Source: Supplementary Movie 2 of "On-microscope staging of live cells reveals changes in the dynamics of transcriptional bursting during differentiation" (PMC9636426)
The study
The authors film transcription of the mouse α-globin gene in live erythroid cells made from mouse embryonic stem cells via embryoid bodies, and stage each cell on the microscope with antibodies to two surface markers, CD71 and Ter119.

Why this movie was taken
It is one of four example cells (Movies 1-4), from day 6 of differentiation. One Hba-a1 allele carries 24 PP7 repeats; PP7 coat protein fused to GFP (PCP-GFP) binds the new RNA, so active transcription can appear as a nuclear spot. Unbound PCP-GFP gives diffuse signal, weaker in the nucleus than in the cytoplasm; some cells also have cytoplasmic foci, which were not analysed. A: the filmed cell, with a red circle at the transcription spot location. B: spot intensity over time. C: projections of CD71, PCP-GFP and Ter119, from one stack taken after filming. D: CD71 against Ter119 intensity for all cells, this cell in red. Spinning disc confocal, a stack every 2.5 min for 1 h. No scale bar.

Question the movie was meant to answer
How does the transcription spot in this one cell behave over an hour, and what are the cell's marker levels?

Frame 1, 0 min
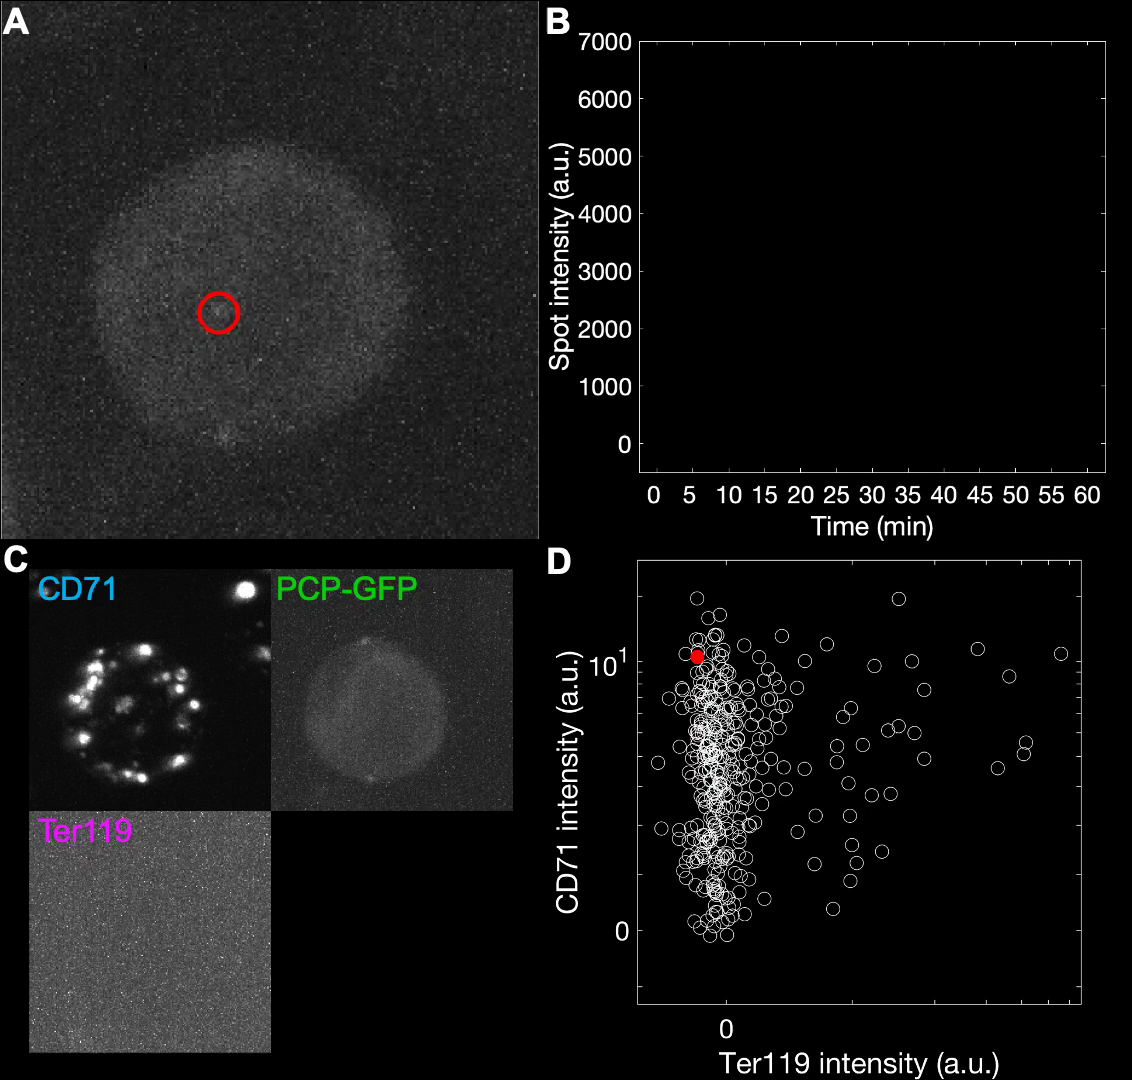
This is a single erythroid precursor, filmed to see whether one tagged α-globin allele is being transcribed at each moment. As RNA polymerase II copies Hba-a1, the nascent RNA exposes PP7 hairpins that PCP-GFP binds, so spot brightness reports roughly how much unreleased transcript sits at the gene. The spot should grow when polymerases load in quick succession and fade as finished RNAs leave. From other work, many mammalian genes fire in such bursts, and α-globin is strongly induced by distal enhancers as erythroid cells mature.

The allele is probably weakly active now: the circled site, within the dimmer central region that is probably the nucleus, holds a faint speck about twice as strong as the next brightest point in the nuclear haze, though no intensity has been plotted yet. This would fit only a few nascent RNAs at the gene. A diffuse bright patch at the cell edge lies outside that region and is probably a cytoplasmic focus, not the gene.

The cell carries abundant CD71, the transferrin receptor that imports iron for heme, but no detectable Ter119, which fits an early erythroid stage; in bone marrow, CD71-positive, Ter119-negative cells are mostly proerythroblasts and basophilic erythroblasts (PMC5507896). CD71 lies in puncta mostly around the periphery, perhaps clustered or endocytosed receptor. These levels were measured after filming, so they stage the cell at the end of the hour.

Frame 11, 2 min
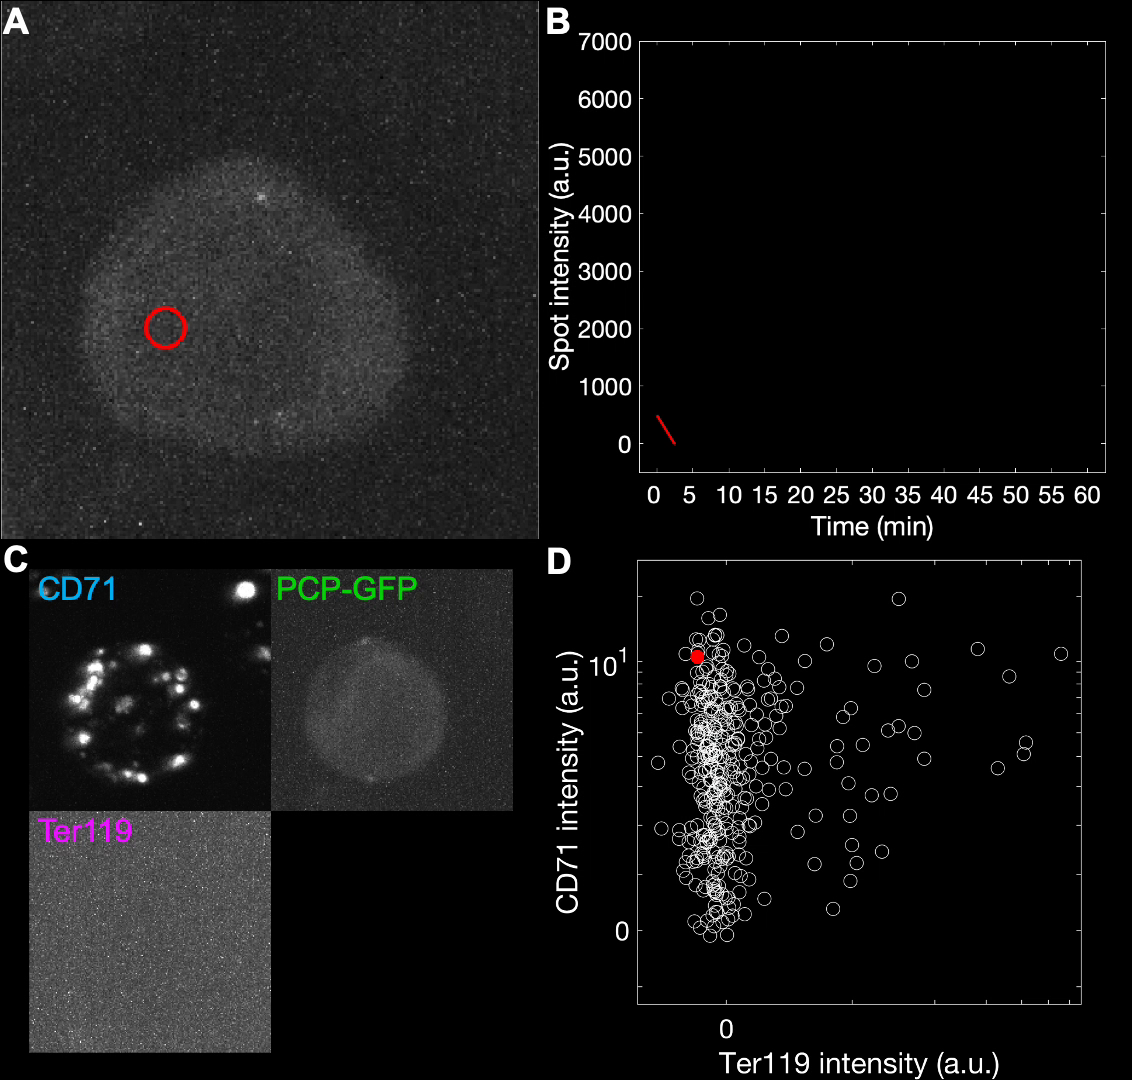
The allele has dropped to no detectable transcription. The trace now gives a weak starting value of about 500 and falls to about zero within one 2.5 min step, and the circled site no longer stands out from free PCP-GFP. Against an axis that reaches 7000, the first reading was probably a few nascent RNAs that have since finished and left without replacement, because its speck stood clear of the nuclear haze and nothing comparable remains where it lay. One step can be long enough for this: polymerase probably crosses the short α-globin gene within a minute or two, although in a β-globin reporter RNAs stayed on average about two minutes more after their 3' end was made (PMC4210818).

The cell has also deformed from nearly round to a blunt triangle, perhaps through cortical contraction or rolling. The circle's shift toward the periphery therefore cannot be read as the gene moving through the nucleus, especially with no spot to track. A sharper focus now lies near the cell edge, outside the dimmer nuclear region, so it is probably cytoplasmic and not renewed transcription.

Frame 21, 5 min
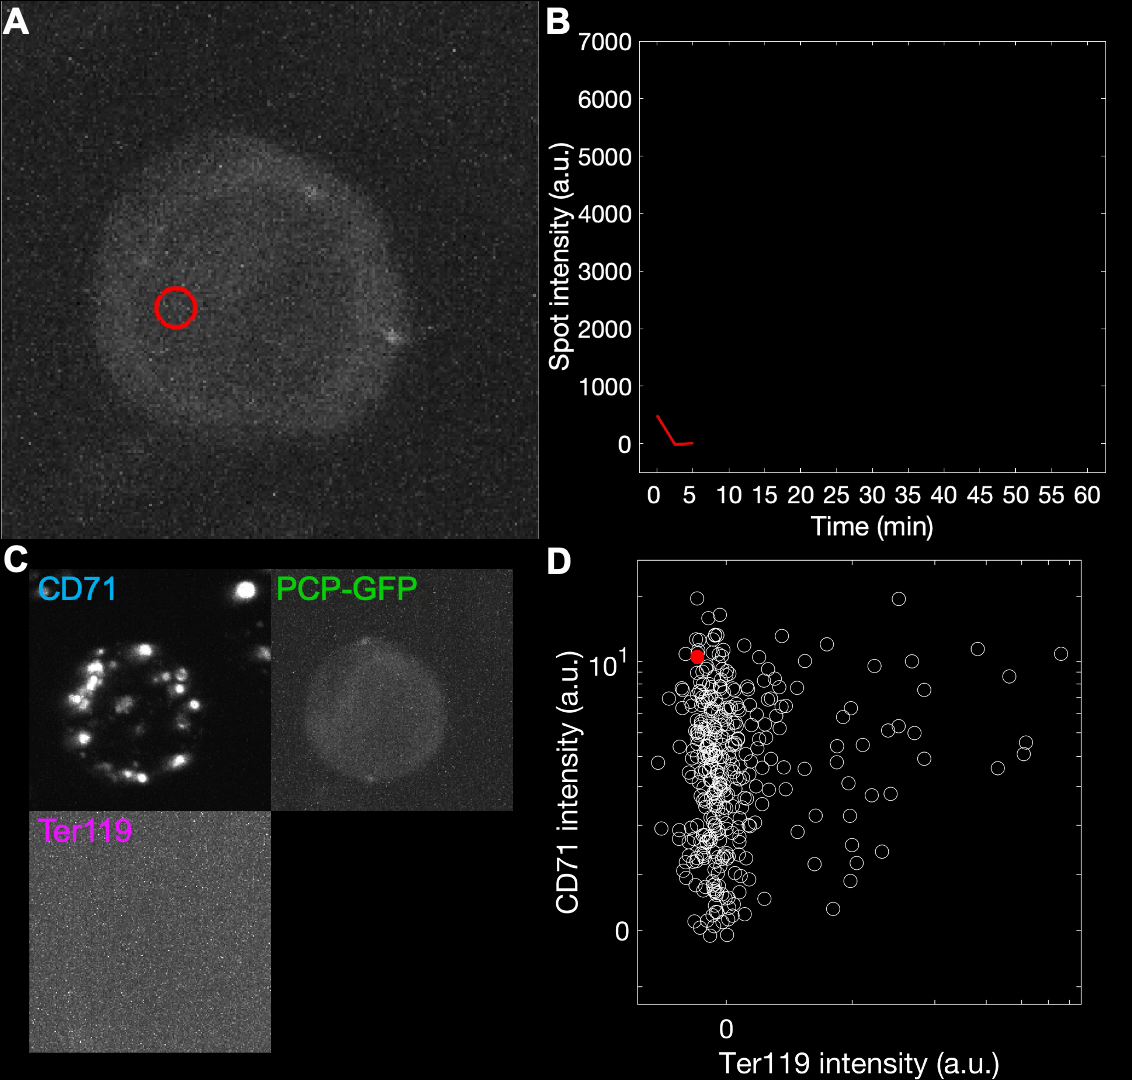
The tagged allele stays silent: its trace remains at about zero for a second reading, and no PCP-GFP spot stands out at the circled site or where the faint first speck lay. Two readings near baseline suggest that few or no polymerases are on the gene. Because the gene probably carried a few RNAs at the start, this looks more like a pause than an allele not yet switched on. A brief initiation between stacks could be missed.

The cell has rounded up again, so its triangular shape was a passing deformation, probably cortical activity or rolling. The dimmer nucleus is now clearer and fills most of the cell inside a thin, brighter cytoplasmic rim. That high nuclear share fits an immature precursor and agrees with the absence of Ter119.

Two PCP-GFP foci lie in this rim, one at the very cell edge. They may be protein aggregates or granules holding tagged RNA; without following them between stacks, I cannot say whether either is the earlier focus.

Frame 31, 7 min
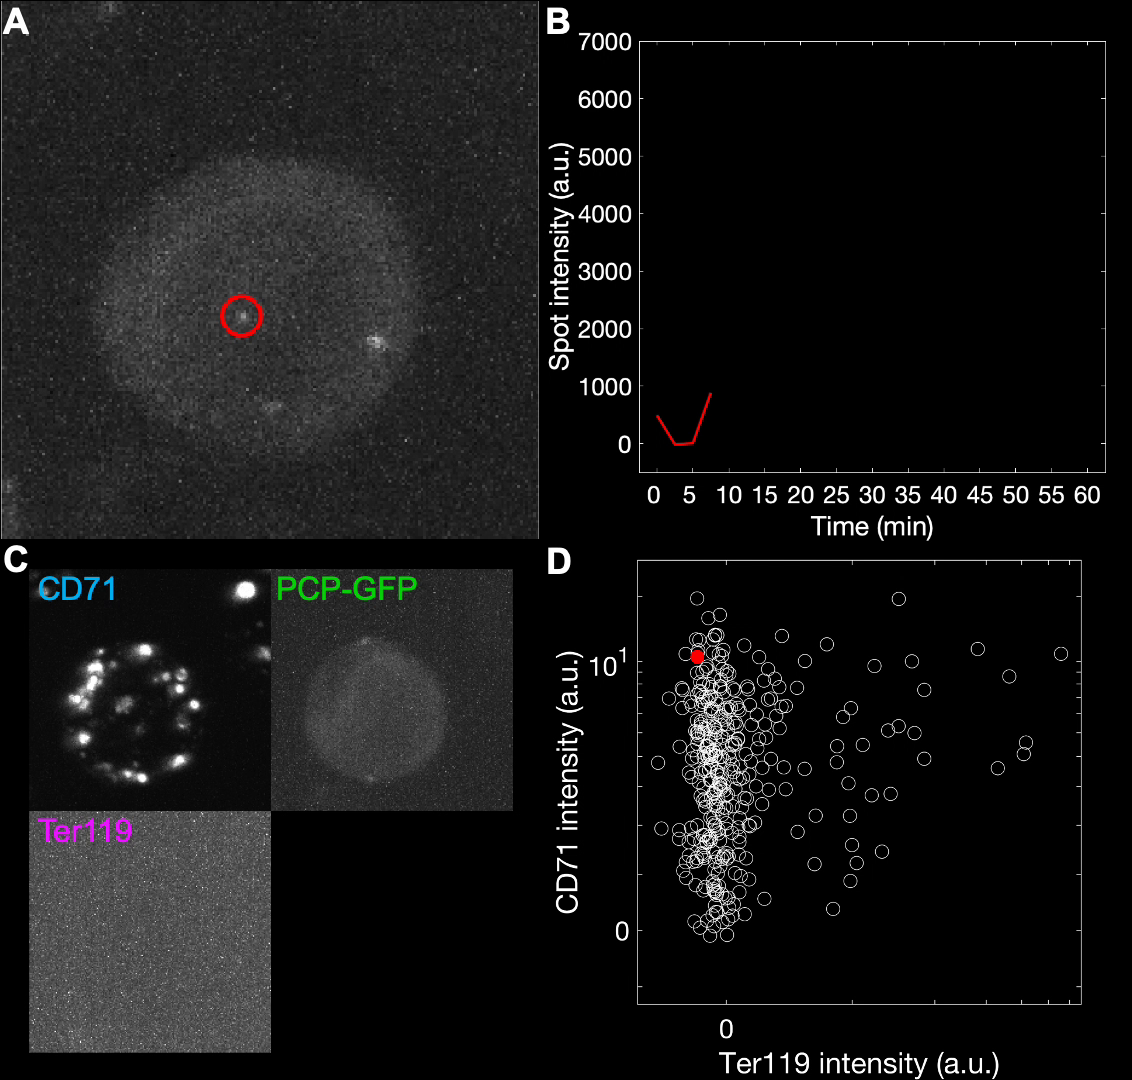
The tagged allele has probably switched on. A small, compact PCP-GFP spot now stands out inside the dim nucleus, and its trace climbs from about zero to nearly 900 in one 2.5 min step. Polymerases have probably begun loading since the last stack, so nascent RNAs carrying PP7 hairpins are collecting at the gene faster than they leave. The signal is still low on a 7000 scale, suggesting only a few transcripts, and a single reading cannot tell a brief firing from the start of a larger burst.

The new spot lies in much the same part of the nucleus as the weak speck at 0 min, so the silence in between was probably a pause between active periods of one locus. The circle's jump toward the middle of the nucleus is not evidence of gene movement, because no spot marked the previous position.

The brighter focus near the nuclear edge and a fainter one elsewhere in the rim are probably cytoplasmic, so brightness alone does not identify transcription.

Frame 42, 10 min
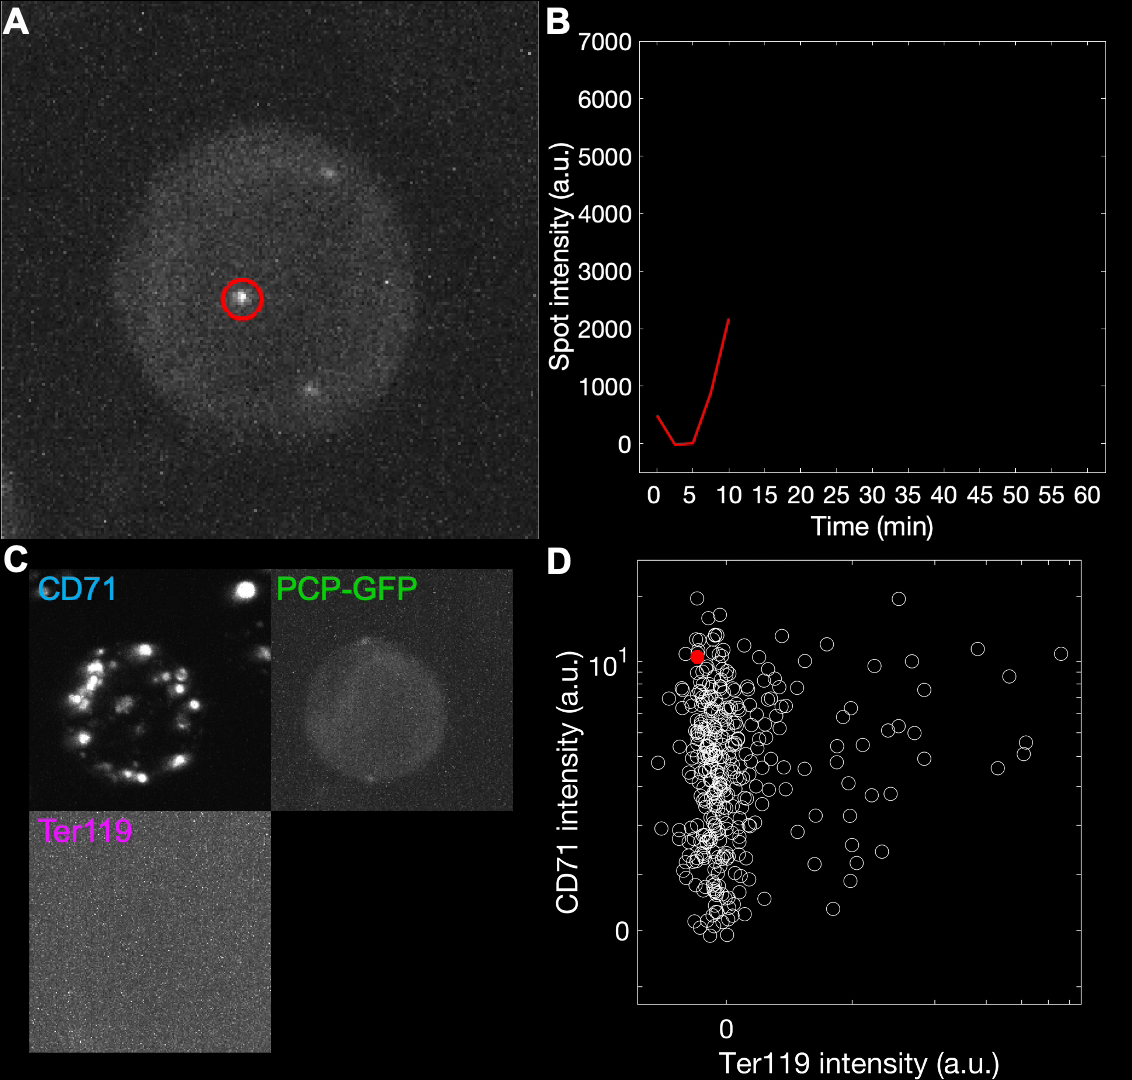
The allele is now firing in earnest. The nuclear PCP-GFP spot has become the brightest structure in the cell, and its trace rises from about 900 to nearly 2200, a larger gain than in the step before. This second consecutive rise, at almost the same place within the nucleus, makes a chance fluctuation unlikely and supports the earlier reading that transcription had switched on.

At a constant initiation rate, a short gene should fill with polymerases and plateau within a few minutes. The accelerating rise therefore suggests that polymerases are loading more often than at 7 min, or that finished RNAs linger at the gene before cleavage and release. Brightness alone cannot separate these. The 7 min reading may also have caught the burst just as it began.

Two weaker foci near the nuclear edge are probably cytoplasmic. Their arrangement has changed while the gene spot stayed put, so they appear to move independently of it.

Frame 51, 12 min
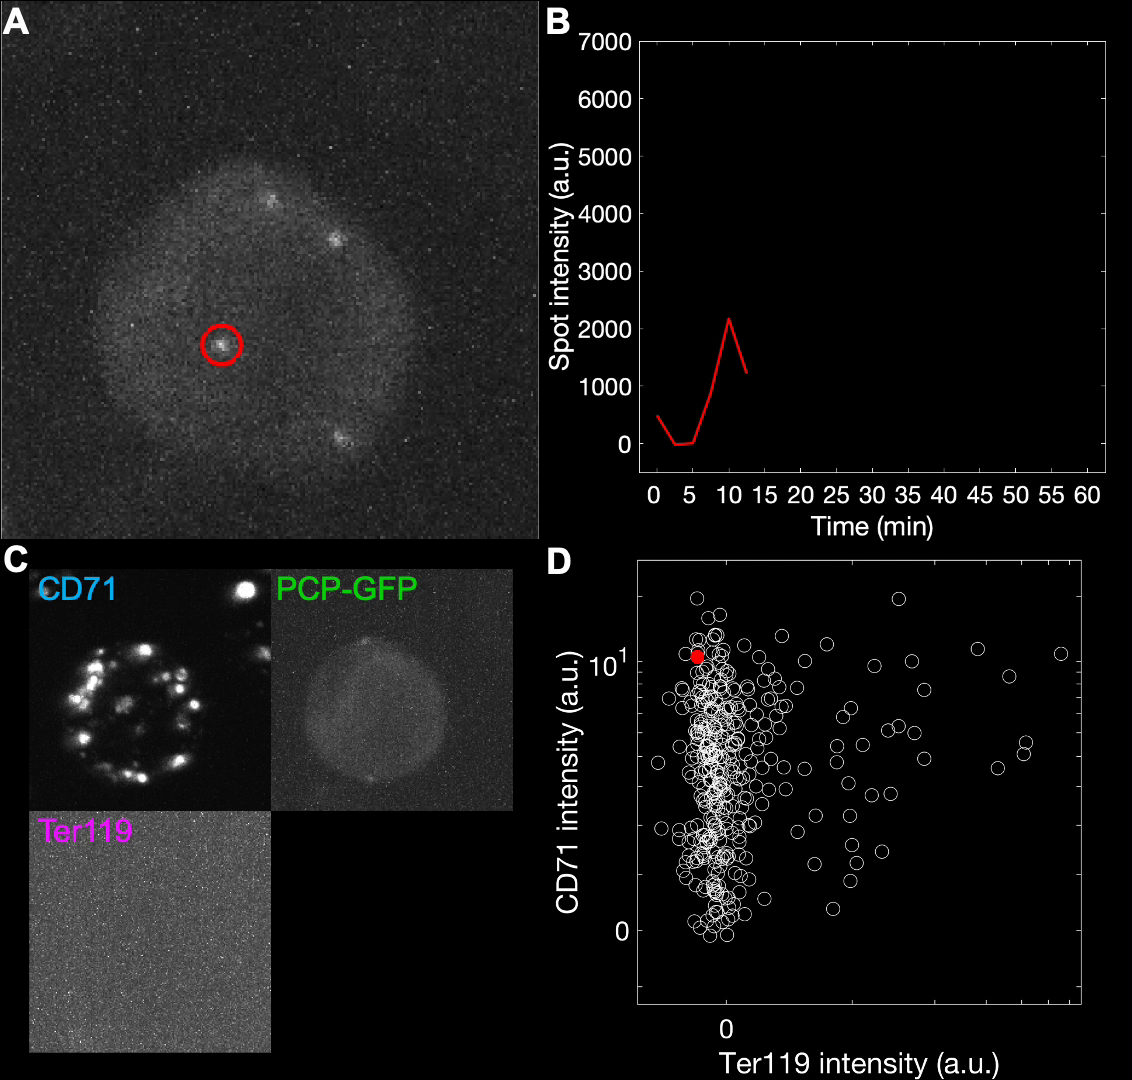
The allele is still transcribing but holds less nascent RNA: its PCP-GFP spot remains distinct inside the nucleus while the trace falls from about 2200 to about 1250. Finished transcripts are probably leaving faster than new polymerases replace them. The diffuse PCP-GFP looks similar and the cytoplasmic foci stay visible, so bleaching is an unlikely cause.

If loading had stopped soon after the last stack, a gene this short could have nearly emptied by now, as the weak early signal did within one step. The remaining signal therefore suggests that initiation continued at a lower rate, stopped only recently, or that some RNAs linger before release. One lower reading cannot say whether the burst is ending or fluctuating.

The cell has shifted and become pointed at one end, and the gene spot moved in much the same direction and distance, so most of its displacement is probably whole-cell movement. Three foci now lie toward the periphery, probably in the cytoplasm; the additional one may simply have moved into view.

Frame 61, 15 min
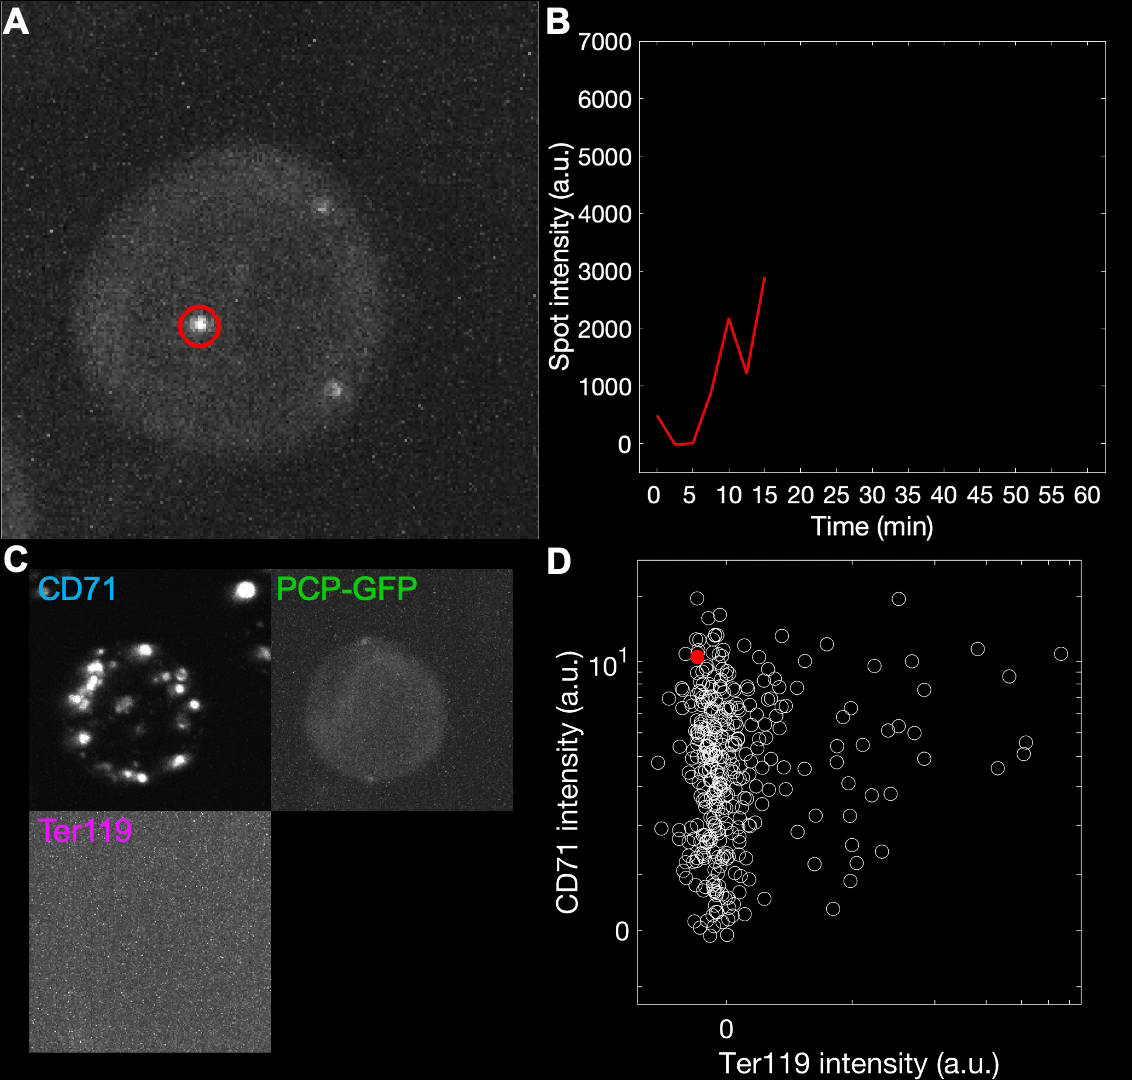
The allele is still in its active period: its PCP-GFP spot more than doubles in one step, from about 1250 to nearly 2900, the highest value and steepest rise so far. The drop at 12 min was therefore a dip, not the end of firing. Polymerases probably loaded in a fresh cluster after a brief lull, adding nascent RNAs faster than finished ones left. If polymerase crosses this short gene within a minute or two, much of the RNA now at the site was probably started since the last stack. Part of the dip could instead be measurement error, because the cell was moving and deformed then.

The cell has rounded up again, and the gene spot has shifted roughly with the cell body, keeping its place in the nucleus. Only two peripheral foci remain visible; they are dimmer than the gene and displaced differently from it, which supports a cytoplasmic location. The missing third may have dispersed, merged or faded, and I cannot tell which.

